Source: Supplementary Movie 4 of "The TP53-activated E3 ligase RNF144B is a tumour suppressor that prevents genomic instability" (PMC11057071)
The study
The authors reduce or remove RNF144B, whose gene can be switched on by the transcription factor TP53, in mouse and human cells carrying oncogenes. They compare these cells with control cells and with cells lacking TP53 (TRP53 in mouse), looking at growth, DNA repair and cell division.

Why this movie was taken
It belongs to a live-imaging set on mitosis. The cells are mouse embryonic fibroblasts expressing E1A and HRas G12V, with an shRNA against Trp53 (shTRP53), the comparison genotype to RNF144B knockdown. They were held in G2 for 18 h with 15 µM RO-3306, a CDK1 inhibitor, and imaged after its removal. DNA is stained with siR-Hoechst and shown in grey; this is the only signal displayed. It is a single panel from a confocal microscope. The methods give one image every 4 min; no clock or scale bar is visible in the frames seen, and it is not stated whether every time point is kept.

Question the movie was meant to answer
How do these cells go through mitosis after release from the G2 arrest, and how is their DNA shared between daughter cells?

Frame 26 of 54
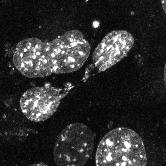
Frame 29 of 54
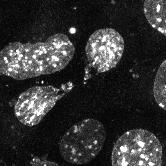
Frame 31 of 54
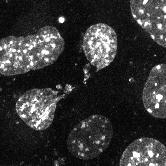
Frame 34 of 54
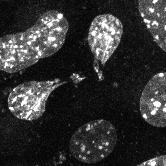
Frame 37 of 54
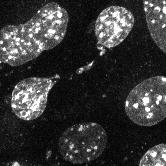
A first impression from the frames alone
Stranded DNA appears to pass from one daughter's side to the other. Frames: the knot starts on the stalk of the teardrop daughter (frames 25-32). It is left behind as that nucleus retreats (34) and lies about midway between the nuclei. From about frame 37 it is nearer the sister, splits (38-41), and ends beside the sister (45-54), briefly joined by a short neck (46-47). Knowledge: a bridge normally runs through a midbody canal, and abscission decides which cell keeps the DNA. Inference: the knot may have been a bead sliding or reeled along a continuous bridge, so one daughter could gain DNA the other loses. Which cytoplasm holds it is unknown, because membrane and midbody are unlabelled.

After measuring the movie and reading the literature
Broken DNA bridge strands a knot between daughters
In one filmed cell division, a clump of DNA came off one daughter nucleus's tail, shifted the same way as the other daughter for about seven frames, split in two and ended between them; the film cannot show which cell kept it.

The test that matters cannot be run: with DNA as the only label, no membrane or midbody and a single 2D view, this movie cannot say which daughter cell owns the stranded DNA. What follows is one event in one movie.

The knot itself is real. After a bridged anaphase each daughter nucleus draws out a chromatin tail facing the other. The knot is the end of the lower-left daughter's tail until about frame 33, is then left behind, passes the midpoint, and divides into two beads. The two beads carry the signal of the single knot, so the second is not debris from the sister.

Between frames 31 and 38 the knot moved (+23,-19). The sister moved (+17,-21); the donor (-7,-12) and uninvolved nuclei moved otherwise, so this is not field drift, and not only a donor backing away from a body fixed in the dish. When the sister came back at frames 43-46 (-27,+12), the knot barely moved (-7,+2). The final closeness is therefore the sister arriving, not a bead travelling along a bridge to her.

Several measurements speak against a handover. The knot-sister distance was already steady while the knot was on the donor's tail (51.6±3.6 px, against 52.7±2.6 afterwards), so nothing need have been newly attached to the sister. From frame 38 to 43 the donor and an uninvolved nucleus keep a steadier distance to the knot than she does, and at 31-38 another uninvolved nucleus is nearly as steady. Step-by-step motion does not favour sister over donor, and the search for a connecting thread failed its control.

A gap separates the knot from the sister's chromatin in 11 of 11 frames from 34 to 44, at all five thresholds tried. If it marks the division plane, the knot stayed on the donor's side; that is an inference. Later contact depends on threshold. At frames 49-53 the knot lies 9-11 px from the donor and 6-7 px from the sister, so 'ends beside the sister' overstates the asymmetry. A shared canal or a binucleate cell also fits.

None of the four other movies shows a knot changing company, and there is no control-genotype movie.

The source legend already describes lagging chromosomes that evolve into micronuclei; Fig. 5 and Fig. S6 count aberrant mitoses but follow no fragment. The nearest paper opened shows bridges giving rows of micronuclei, and reciprocal gain and loss after bridge breakage is established. What remains new is a single tracked detachment: a useful illustration, not evidence of DNA transfer between cells.

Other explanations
Rivals 1-3 concern where K ends up and divide the same outcome; none can be tested with DNA alone.
1. K stays in A's cytoplasm and only A's nucleus withdraws. For: a K-B gap in 11 of 11 frames 34-44 and unchanged order A, small bead, K, gap, B tail; K-B distance was the same before and after detachment. Against: K did move about 30 px in B's direction at 31-38. About 45%.
2. K ends in B's cell (transfer of DNA that was on A's tail). For: that motion and the late contact at low thresholds. Against: the gap, the remaining 2-4 px separation at high thresholds, near-equidistance at the end. About 20%.
3. Shared unresolved canal or one binucleate cell. For: nuclei return to 52-58 px centroid separation; Movie 1 re-merges. About 35%.
4. A bead sliding along a continuous bridge toward B. Against: no net approach to B at 31-43 and the final closing is B moving. About 8%.
5. Whole-field drift or splicing. Against: other nuclei move in other directions and there are no repeated frames. Below 5%. Overlap in depth at 45-54 is not excluded.
6. Second bead from B's tail: rejected by signal conservation.

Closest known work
Nearest opened: PMC2851613 (passages). HeLa H2B-GFP time-lapse; chromatin bridges give multiple micronuclei or buds 'in line'. Same: a beaded bridge giving small bodies. Left as new: only the frame-by-frame track of one detached piece; differs also in using hydroxyurea.
PMC7347108 (opened, passages): reciprocal gain and loss in all 20 daughter pairs sequenced after bridge breakage. Same: the consequence the first reader inferred, already known. Differs: it finds micronucleation is not an immediate consequence of breakage in interphase.
PMC11446916 (opened, passages): micronuclei forming during bridge resolution, about 35% of bridge-resolution events, in PC-3 cells.
Not opened, abstracts only: PMC4855533, PMC8160109, PMC10131833, PMC12528419 (chromatin trapped in the canal, breakage, nuclear tension); PMC10307639 (fragments inherited by one daughter in the next mitosis).

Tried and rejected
- My own claim that constant K-B distance shows coupling to B: weakened. It predates detachment, depends on the window, and other nuclei are as steady or steadier.
- Centroid drift control: weak, because the uninvolved nuclei tracked over the main windows touch the frame edge; repeated by patch tracking, where the top-right patch had a poor match (minimum 0.22) and is not used.
- Second bead from B's tail: rejected.
- Thread test: failed its control.
- Step correlation with B over A: not significant.
- Knot mass growing about 40% in disc masks: mask artefact (a check versus 19).
- Repeat in Movies 1, 2, 3, 5: 0 of 4.

